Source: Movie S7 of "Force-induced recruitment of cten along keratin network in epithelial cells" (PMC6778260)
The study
The authors pull on cultured epithelial cells with a micrometer-sized glass needle and film how tensin-family proteins and the cytoskeleton behave under mechanical strain. The needle is placed on a neighbouring "sacrificial" cell and slowly moved away, so strain reaches the cells of interest through cell-cell contacts; the analysed cells are not touched by the needle.

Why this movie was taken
To image cten (tensin 4) together with the keratin intermediate filament network while cells are stretched. The cells express mEmerald-keratin 18 (green in the merge) and tomato-cten (red in the merge). They are most likely MDCK (dog kidney epithelial) cells, though the movie's caption does not say so. Layout: three stacked panels of the same field, keratin 18 (top, grey), cten (middle, grey) and merge (bottom). Live spinning disk confocal, 40x objective, 37 °C. The printed clock (minutes:seconds) runs from 00:00 to 09:55 over 120 frames, about 5 s apart. The needle is not labelled and no scale bar is visible in the frames supplied.

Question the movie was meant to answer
How are keratin 18 and cten each distributed before and during stretch, does either distribution change, and how do the two compare?

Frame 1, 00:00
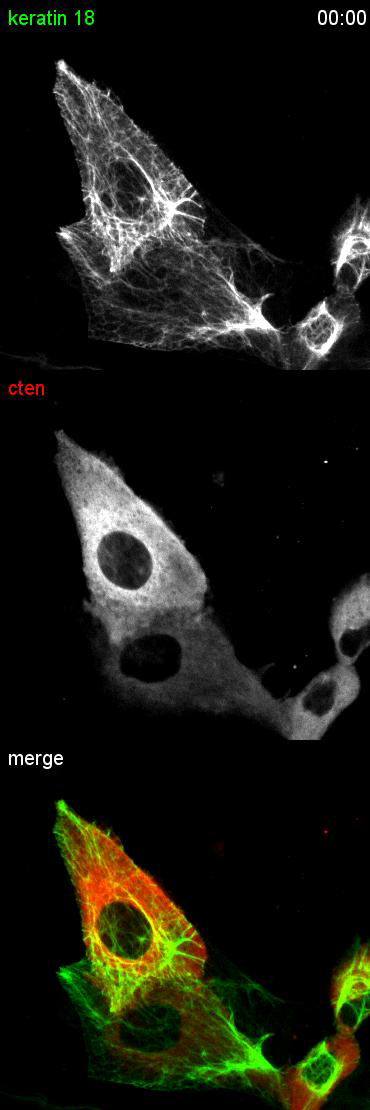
These epithelial cells carry keratin 18, which normally pairs with a type II keratin, usually keratin 8, to form tough, extensible intermediate filaments. In other epithelia, desmosomes anchor these filaments at cell-cell contacts, so the network can spread load from cell to cell. Cten is a short tensin best known from integrin adhesions, where its SH2 and PTB domains bind partners; it lacks the actin-binding region of the longer tensins (PMC12383349). The experiment asks whether strain passed through neighbouring cells moves cten onto keratin, or rearranges either protein.

At the start, the two proteins are distributed very differently. Keratin forms a mesh through both large cells, wraps the upper cell's nucleus, and gathers into a hub with thick spokes at that cell's flank and into bundles at the lower cell's narrow end, toward the small neighbours. Those bundles probably mark anchorage or existing tension. Cten is mostly diffuse in the cytoplasm and largely excluded from nuclei, so most of it looks soluble. Over the upper cell's nucleus, where the diffuse signal is low, a faint cten pattern does follow the keratin filaments, which could be a little bound cten or thin cytoplasm around them. A slightly brighter rim along the upper cell's edge could be cortical cten or cell thickness. The upper cell has more cten than the lower, probably from uneven expression. Nothing yet shows applied stretch, so this serves as the provisional baseline.

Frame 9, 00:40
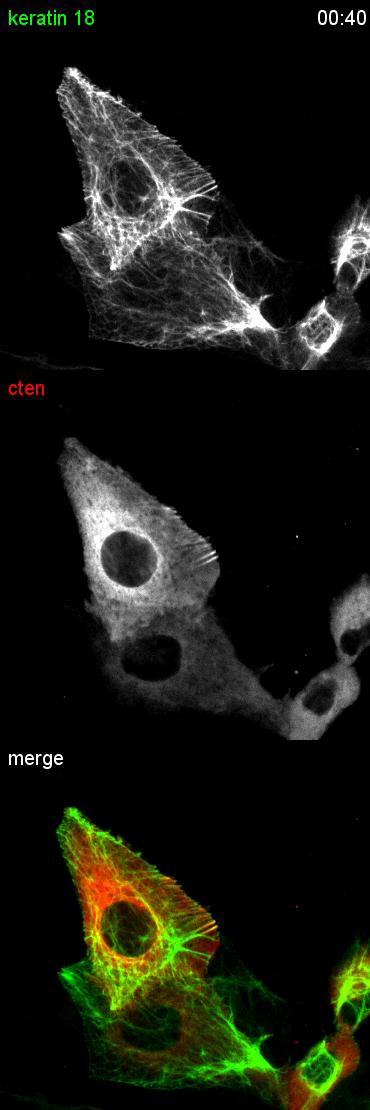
The upper cell is now being stretched sideways, and its cten responds within seconds. Its right flank moves outward while the lower cell and small neighbours barely move, so strain probably arrives through an unlabelled neighbour, which makes that flank a cell-cell contact.

Keratin deforms first: from about 00:20 to 00:25 the fine mesh beside the flank straightens into parallel filaments along the pull, probably existing filaments drawn taut rather than new assembly. Cten is still diffuse then. Short streaks show at the flank by 00:30, and by 00:40 several are bright. The two brightest lie on the outer ends of the keratin hub's uppermost thick spokes, and weaker ones lie on the straightened fine filaments above. Soluble cten probably binds there, since seconds is too fast for new synthesis. The hub's lower spokes are just as thick yet carry little cten; they end where the flank is less sharply drawn out, so load along the filament, rather than keratin density alone, seems to decide recruitment.

Actin is not imaged, so cten could instead be on stress fibres or adhesions aligned with keratin; stretched membrane ridges are less likely.

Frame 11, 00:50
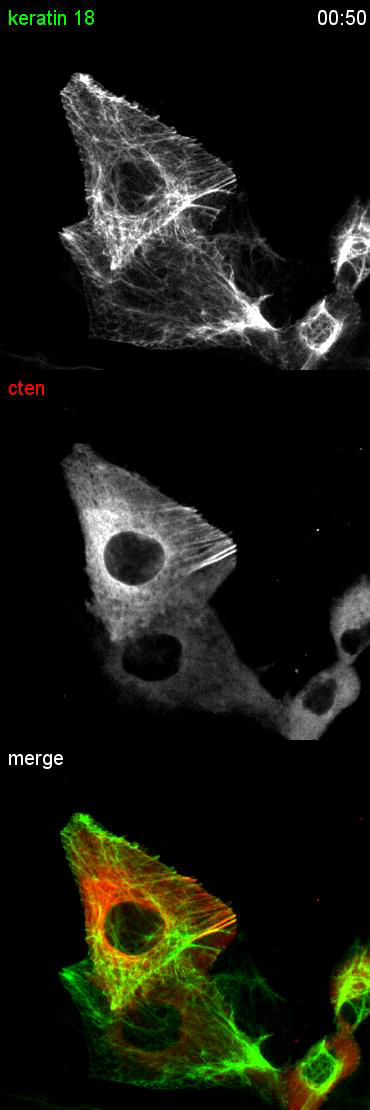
The pull has deepened, and cten now marks long, continuous fibres rather than just their outer ends. The upper cell changes little until 00:45. By 00:50 its flank is drawn outward to a blunter point, the nucleus widens slightly along the pull, and the cell's far tip shifts toward the pull, so the load is crossing the whole cell.

Cten follows that step within 5 s: the two brightest streaks extend inward toward the keratin hub beside the nucleus, and thinner ones appear along the upper flank. Many overlie taut keratin filaments. Probably more soluble cten is binding as tension spreads inward along each fibre.

The thick keratin bundles just below still carry little cten. They end on the receding part of the flank, off the main line of pull, so they may simply bear less tension. The lower cell, barely strained, keeps diffuse cten. Parallel actin fibres remain possible, but the long overlap makes short focal adhesions a less likely explanation.

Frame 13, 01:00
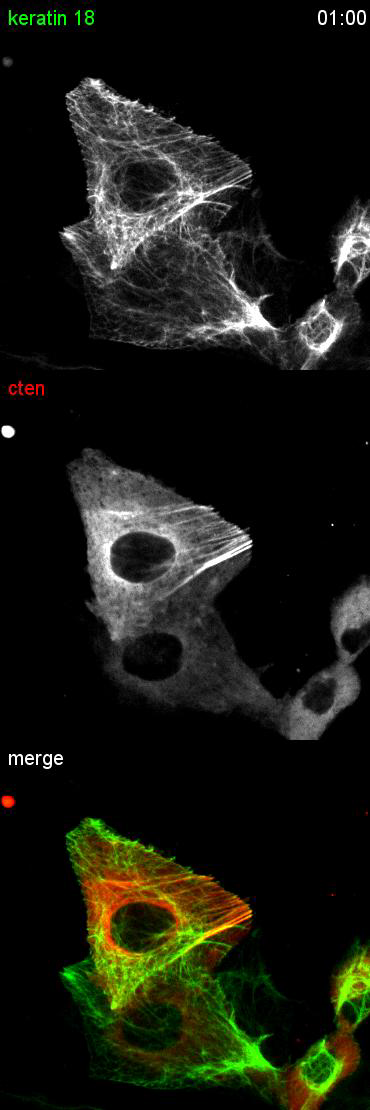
The upper cell now carries the load along cten-decorated fibres on both sides of its nucleus. The flank is drawn further out in both 5 s steps, and the nucleus lengthens along the pull by roughly a tenth while barely narrowing across it, so strain is reaching deep into the cell. The far edge and tip also shift toward the pull, so the cell is partly being dragged as well as stretched.

Cten spreads with this strain. On one side its brightest streak runs past the keratin hub beneath the nucleus; on the other, a line from the upper flank brightens and continues toward the opposite edge. This again suggests soluble cten binding along tensed fibres. The first streak follows a thick keratin bundle, whereas the curved, probably slacker bundles below remain poor in cten, so bundles recruit cten once they lie on the load path. The second line also follows keratin, although the filaments there are thin, so cten's brightness is not proportional to keratin amount. Parallel actin is not imaged and cannot be excluded. The lower cell's cten stays diffuse.

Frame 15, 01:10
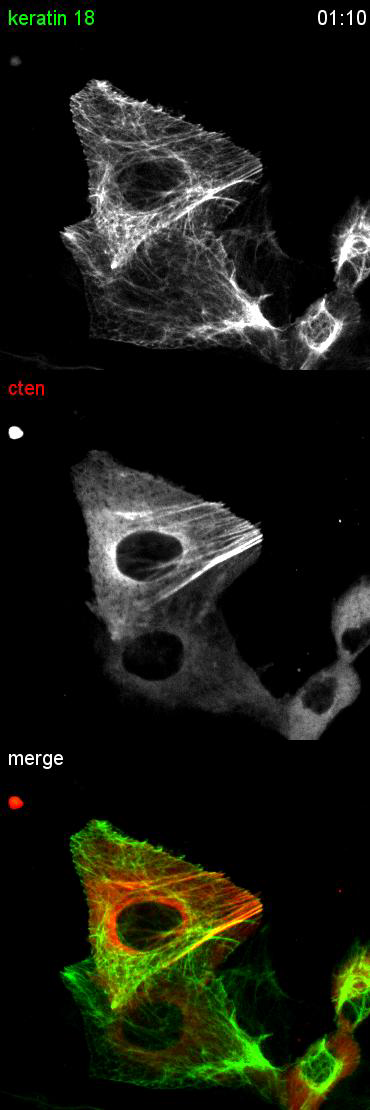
The upper cell is being stretched between the receding flank and a lower tip that holds fast, and cten is filling in along the line between them. The flank moves outward in both 5 s steps while the tip resting on the lower cell stays put. The far upper end follows by rather more than half as much, so the body shears around the fixed tip as well as lengthening. That tip is probably anchored to the substrate or to the lower cell. The nucleus mostly travels with the pull now, lengthening only slightly.

Cten's main streak brightens and extends past the keratin hub, along the thick bundle toward the anchored tip, as expected if soluble cten keeps binding where tension is held between two attachments. The line above the nucleus also strengthens, along thin keratin filaments. The curved bundles below stay cten-poor even though they lie beside the bright streak, which favours load over keratin amount as the cue, although an unseen actin cable could share that load. The lower cell's cten remains largely diffuse.

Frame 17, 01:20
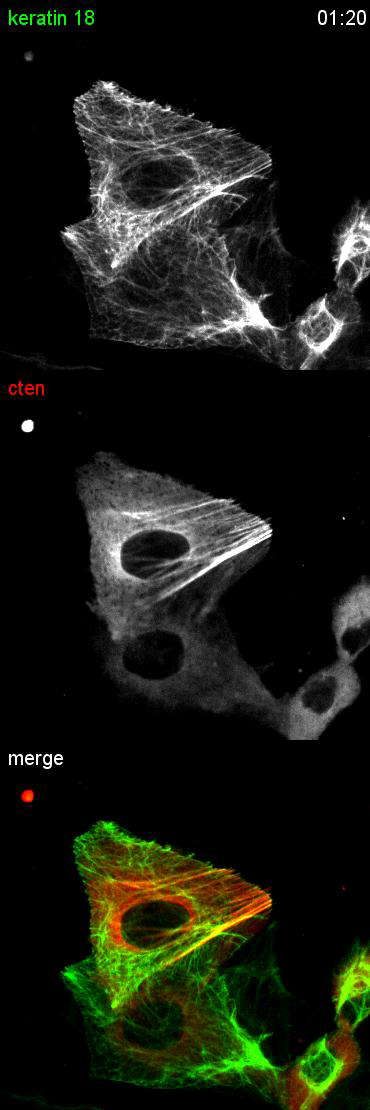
The upper cell keeps lengthening under continued pull, and cten strengthens mainly on fibres already marked. Its flank advances in both 5 s steps while the far upper end follows about two thirds as far and the lower tip stays nearly fixed. The nucleus is mostly carried along, hardly lengthening, so most of the new strain falls on the cytoplasm around it.

Thin cten lines now show more clearly across the nuclear area. The nucleus excludes soluble cten, so these must be bound fibres passing over or under it. They run along thin keratin filaments in the same place, so here too cten sits with keratin, although these filaments are far fainter than the thick bundles and actin is not imaged.

Faint oblique cten streaks also become clearer in the dim lobe below the flank, which matches the lower cell's cten level and merges with it. The lower cell is probably beginning to take load there. Some curved, cten-poor keratin bundles may therefore belong to this low-expressing cell, which weakens the case that they lacked tension.

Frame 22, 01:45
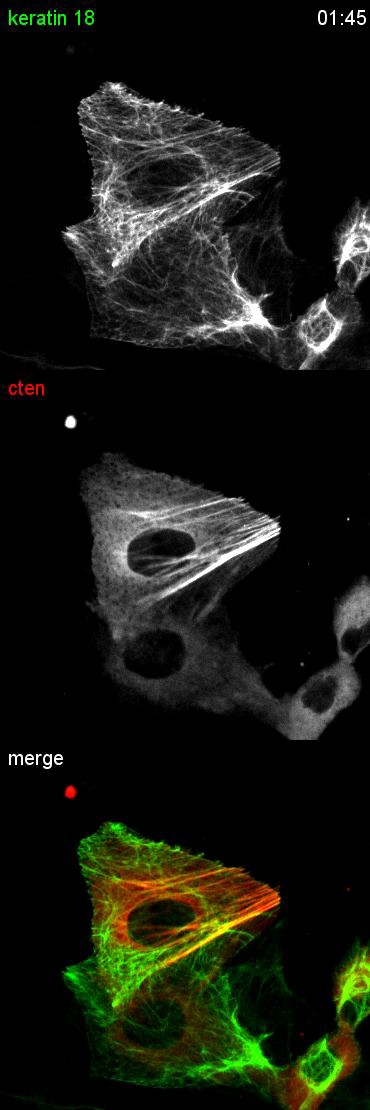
The upper cell's cten keeps building up even as its stretching slows, which fits binding to fibres held under tension rather than only to fibres still lengthening. The flank advances most between 01:20 and 01:25, then creeps outward in smaller steps. The nucleus and far upper end now cover more than half that distance, and the nucleus barely changes length, so much of the movement is dragging and shearing of the body around the lower tip, which still holds fast.

Cten thickens along the main streak toward that tip, and the lines crossing the nuclear area sharpen. Keratin mainly shifts with the cell, without gaining comparable new bundles, so cten is probably decorating existing structures. The main streak overlaps a thick keratin bundle, and the lines across the nucleus follow thin keratin filaments, so both large and small loaded filaments seem able to carry cten. Load-bearing actin alongside them is not imaged.

The oblique cten streaks in the dim lobe become clearer, while the lower cell's body and nucleus stay put and its cten there remains diffuse, suggesting that only its stretched edge is loaded.

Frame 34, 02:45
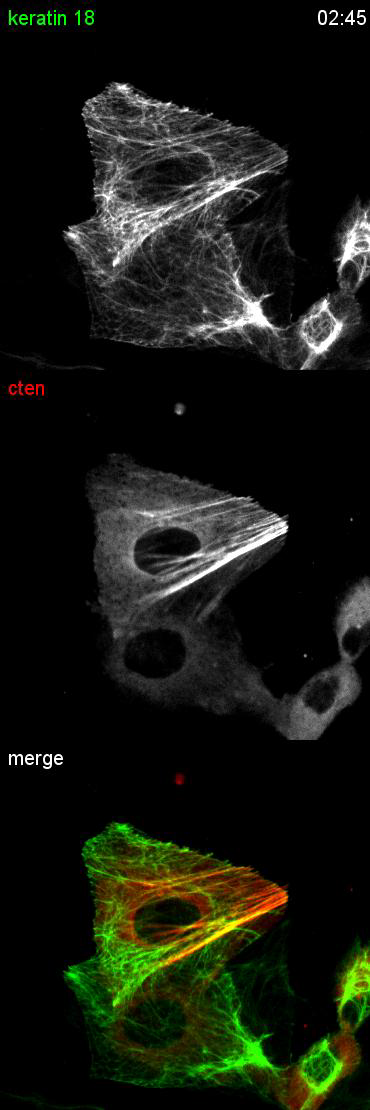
The upper cell has passed from active stretching into slow creep, and cten stays on its loaded fibres. The flank advances only slightly over this minute, in small, diminishing steps, while the nucleus follows most of that distance without lengthening further. The lower tip still holds fast, so the cell is probably yielding slowly under a nearly steady load.

Cten's main streak and the lines crossing the nuclear area persist throughout, so binding outlasts rapid deformation. Diffuse cten in the upper cell falls by about a quarter to two fifths, leaving the fibres in sharper contrast, while the unstretched small neighbours lose only about 7%. Bleaching therefore explains little of it: soluble cten is probably being depleted by binding, or the stretched cell is thinning.

Keratin keeps its architecture and shows no matching build-up. Overlap is strong along the thick bundle below the nucleus, and the lines across the nucleus still follow thin keratin filaments, so cten goes where keratin is but not in proportion to it. The oblique streaks at the lower cell's loaded edge also persist, while its body stays in place.

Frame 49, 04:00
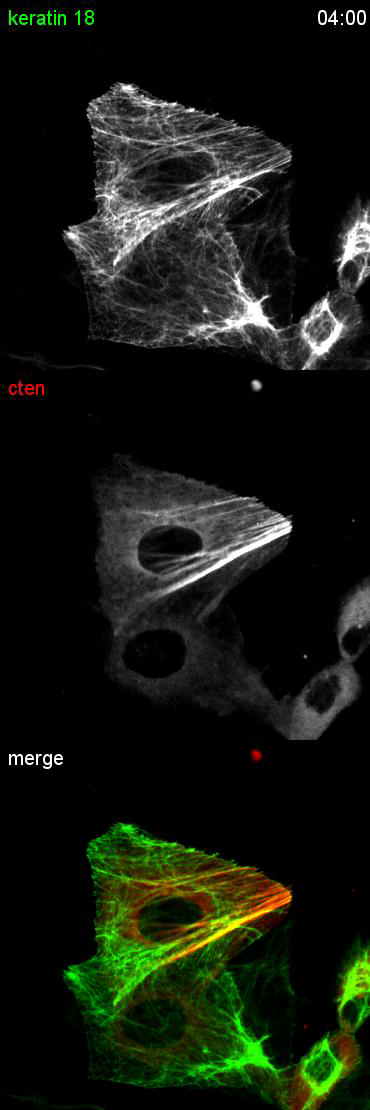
The upper cell is close to holding a steady stretch, and cten on its inner fibres is thinning. The flank creeps outward only slightly over 75 s, the nucleus follows a little without clearly lengthening, and the lower tip stays fixed.

Cten remains strong on the outer fibres converging on the flank, but these sit at the ceiling of the display, so a gain or small loss there cannot be read. The inner stretch of the main streak, the line above the nucleus and the lines crossing it each lose roughly a fifth to a quarter, against about 7% in the unstretched small neighbours. That is more than bleaching should remove, so cten is probably leaving inner segments as their tension relaxes; a smaller soluble pool or slight focus drift could also weaken them. Diffuse cten in both large cells falls faster than in the small neighbours too, so the freed cten does not visibly accumulate in the cytoplasm.

Keratin's layout barely changes, and it does not thin along the same inner stretch. Cten loss is therefore not a loss of keratin.

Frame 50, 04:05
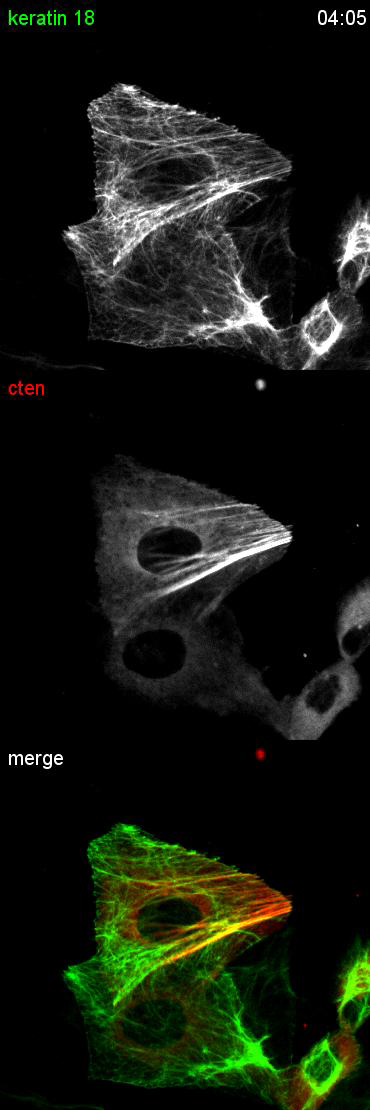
The stretched contact has suddenly been moved sideways, ending the slow creep and redirecting the load on the upper cell. Within 5 s the pulled flank swings toward the lower cell's side without reaching further outward, while the nucleus and lower tip stay put. This probably reflects a change in the needle's direction or a slip in the sacrificial cell, although neither is visible.

Only the outer halves of the cten fibres pivot, so the previously straight main streak now bends beyond the nucleus, and the thick keratin bundle bends with it. That shared bend suggests that the two are mechanically linked or confined together, with the inner part held by surrounding cytoskeleton or adhesions. The flank now lies slightly closer to the anchored lower tip, so tension along this bundle has possibly fallen.

Cten nevertheless remains bright on the bent fibres, with no clear release within 5 s. Later frames must show whether it stays if the load has really dropped.

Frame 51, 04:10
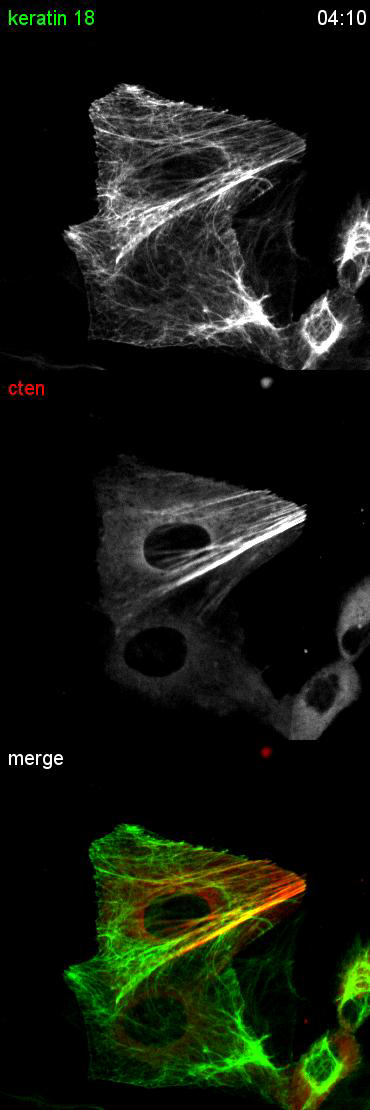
The upper cell is under load again, and more strongly: within 5 s the pulled flank swings back away from the lower cell and reaches further outward. The anchored lower tip stays put, so the line between them lengthens by roughly a tenth. The nucleus, unmoved by the previous swing, is now carried along without clearly lengthening, while the far upper end shifts about half as far as the nucleus, so the cytoplasm on both sides must absorb the strain.

The main cten streak and the thick keratin bundle straighten together. Cten is not visibly lost, and the outer fibres stay bright as they fan into the flank, although they are too bright on the display to show a gain. Cten therefore stayed bound through the brief bend; either the fibres never went slack, or unbinding takes longer than a few seconds.

The curved keratin strand just below stays hooked and cten-poor beside these taut fibres, consistent with load mattering more than keratin amount, though it may belong to the lower cell.

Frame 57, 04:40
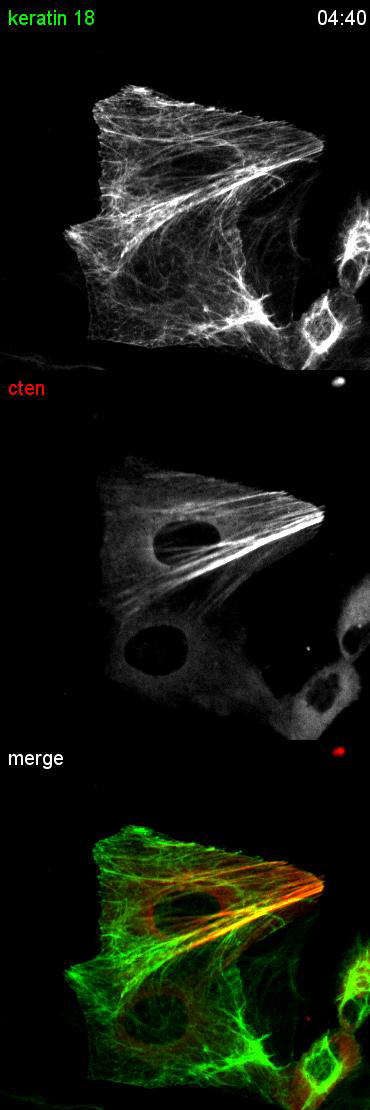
The upper cell is being stretched further, and parts of its inner cten pattern become clearer again. The pulled flank advances most between 04:15 and 04:20, then in shrinking steps. The nucleus and the far upper end both follow roughly half that distance, and the nucleus does not clearly lengthen. The lower tip holds, so the strain falls mainly between it and the moving body, and between the nucleus and the flank.

Thin cten streaks now show more clearly beyond the nucleus toward the anchored tip, and the line above the nucleus sharpens, by about 15% once bleaching is allowed for. Cten on that line had faded during the slow creep, so its partial return under renewed pull supports inner tension having relaxed then, though focus could contribute. The lines crossing the nucleus do not gain, so the return is local. Oblique streaks at the lower cell's edge also remain, lengthened by the pull, while its body and nucleus stay put.

Keratin mostly shifts and straightens with the cell, without comparable build-up. The hooked strand is carried along but stays curved and cten-poor, so being displaced is not enough to recruit cten.

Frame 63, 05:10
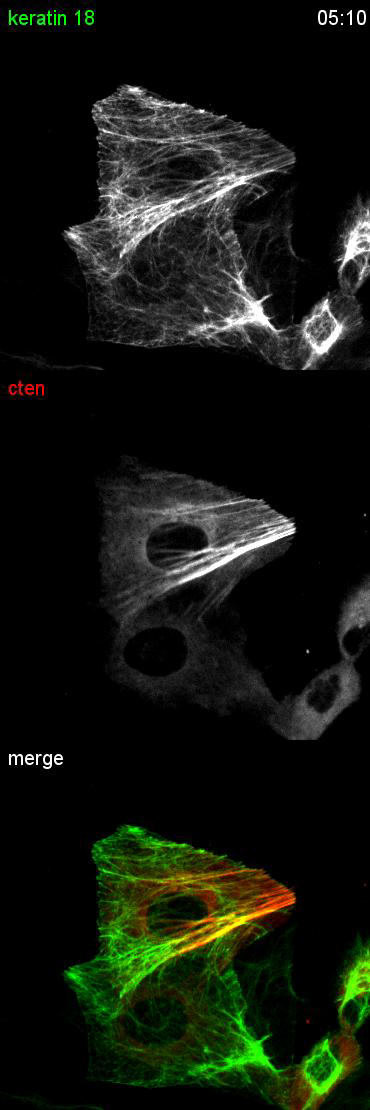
The upper cell has lost much of its applied load and is recoiling. Its flank holds until 04:45, springs back toward the nucleus by 04:50, then retracts in smaller steps. That sequence suggests fast elastic recoil followed by slower viscous or contractile shortening. The needle may have been moved back, or the link to the pulled neighbour may have slipped or torn; neither is visible. The nucleus follows partway back and the lower tip stays fixed, leaving the line between flank and tip a little over a tenth shorter.

Cten does not leave with the snap. Over the next 20 s the inner part of the main streak, the line above the nucleus and the lines crossing it keep their brightness, and the outer fibres remain bright; the brightest area shrinks roughly as the fibres shorten. Bound cten therefore outlasts the drop in load by at least tens of seconds, through slow unbinding or tension that remains. The fibres shorten without obvious buckling, so they probably keep some tension, perhaps through actomyosin, which is unlabelled. Keratin retracts with the cell and keeps its layout.

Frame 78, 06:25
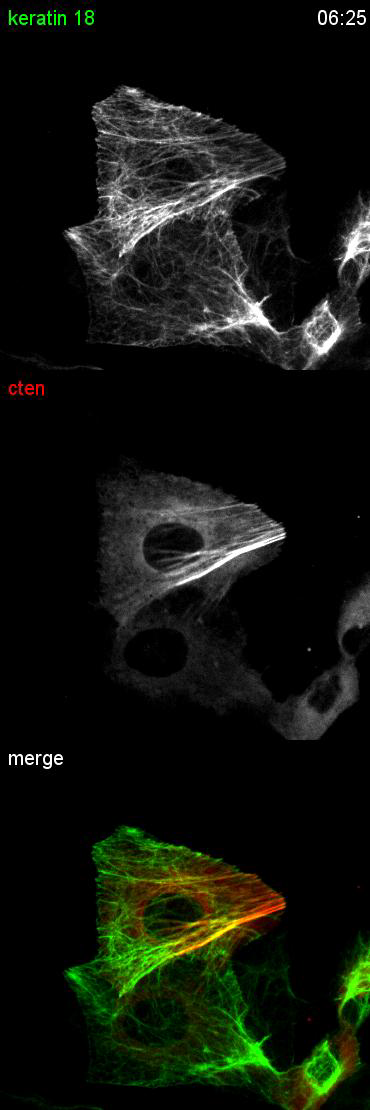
The upper cell finishes its recoil as a slow, decelerating relaxation. Its flank slips back mostly before 05:50 and barely moves after 06:00, while the nucleus follows about half as far, shortening slightly and widening, and the lower tip stays fixed. This suggests viscous or contractile shortening toward a new balance, with strain on the nucleus easing, at a length still well beyond the unstretched state.

Cten declines unevenly over the minute. The line above the nucleus loses more than bleaching would take, about a quarter beyond what the unstretched neighbours lose. The inner stretch toward the anchored tip dims only about as much as they do, and the oblique streaks at the lower cell's edge persist. Cten stays strong from beneath the nucleus to the flank. Meanwhile the upper cell's diffuse cten holds its level although those neighbours bleach by more than a tenth, so cten is probably returning from fibres to the soluble pool, or the cell is thickening as it shortens.

The remaining fibres stay straight, consistent with residual pull or unlabelled actomyosin contraction. Keratin keeps its filaments where cten has faded, so cten loss is not keratin disassembly.

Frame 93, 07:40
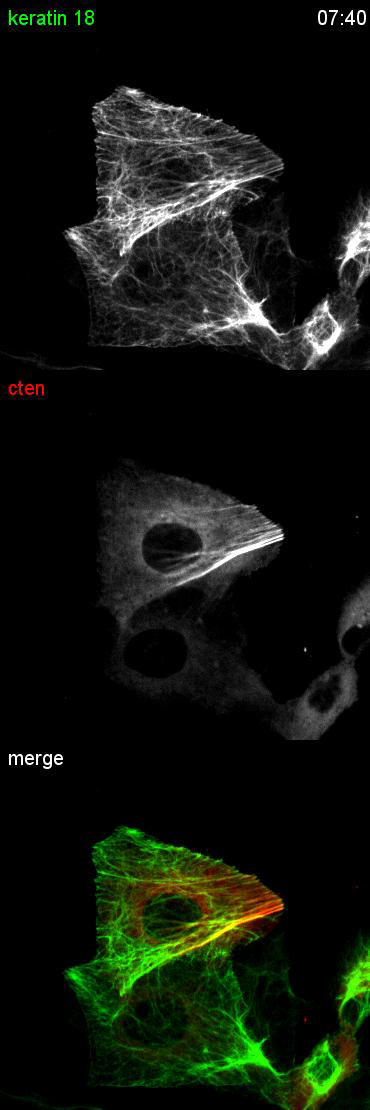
The upper cell has settled into a nearly steady, still-stretched state, so its remaining pull and its internal resistance are probably almost balanced. Over these 75 s its flank slips back only marginally, the nucleus and lower tip hold their positions, and the long fibres stay straight.

Cten remains concentrated on the outer fibres from beneath the nucleus to the flank, more than two minutes after the recoil. Its inner stretch toward the anchored tip falls by about a sixth, and the lines crossing the nucleus and the lower cell's oblique streaks by about a quarter or more, while the unstretched neighbours bleach by only about 5%. The upper cell's diffuse cten hardly changes. With the shape nearly constant, that combination is best read as cten slowly leaving the fibres and topping up the soluble pool, probably because tension along the fibres is still relaxing. The strong outer signal suggests sustained tension or slowly exchanging cten.

Keratin keeps the same mesh, thick bundles and hooked strand, with no visible disassembly or regrouping. Cten is thus leaving filaments that persist.

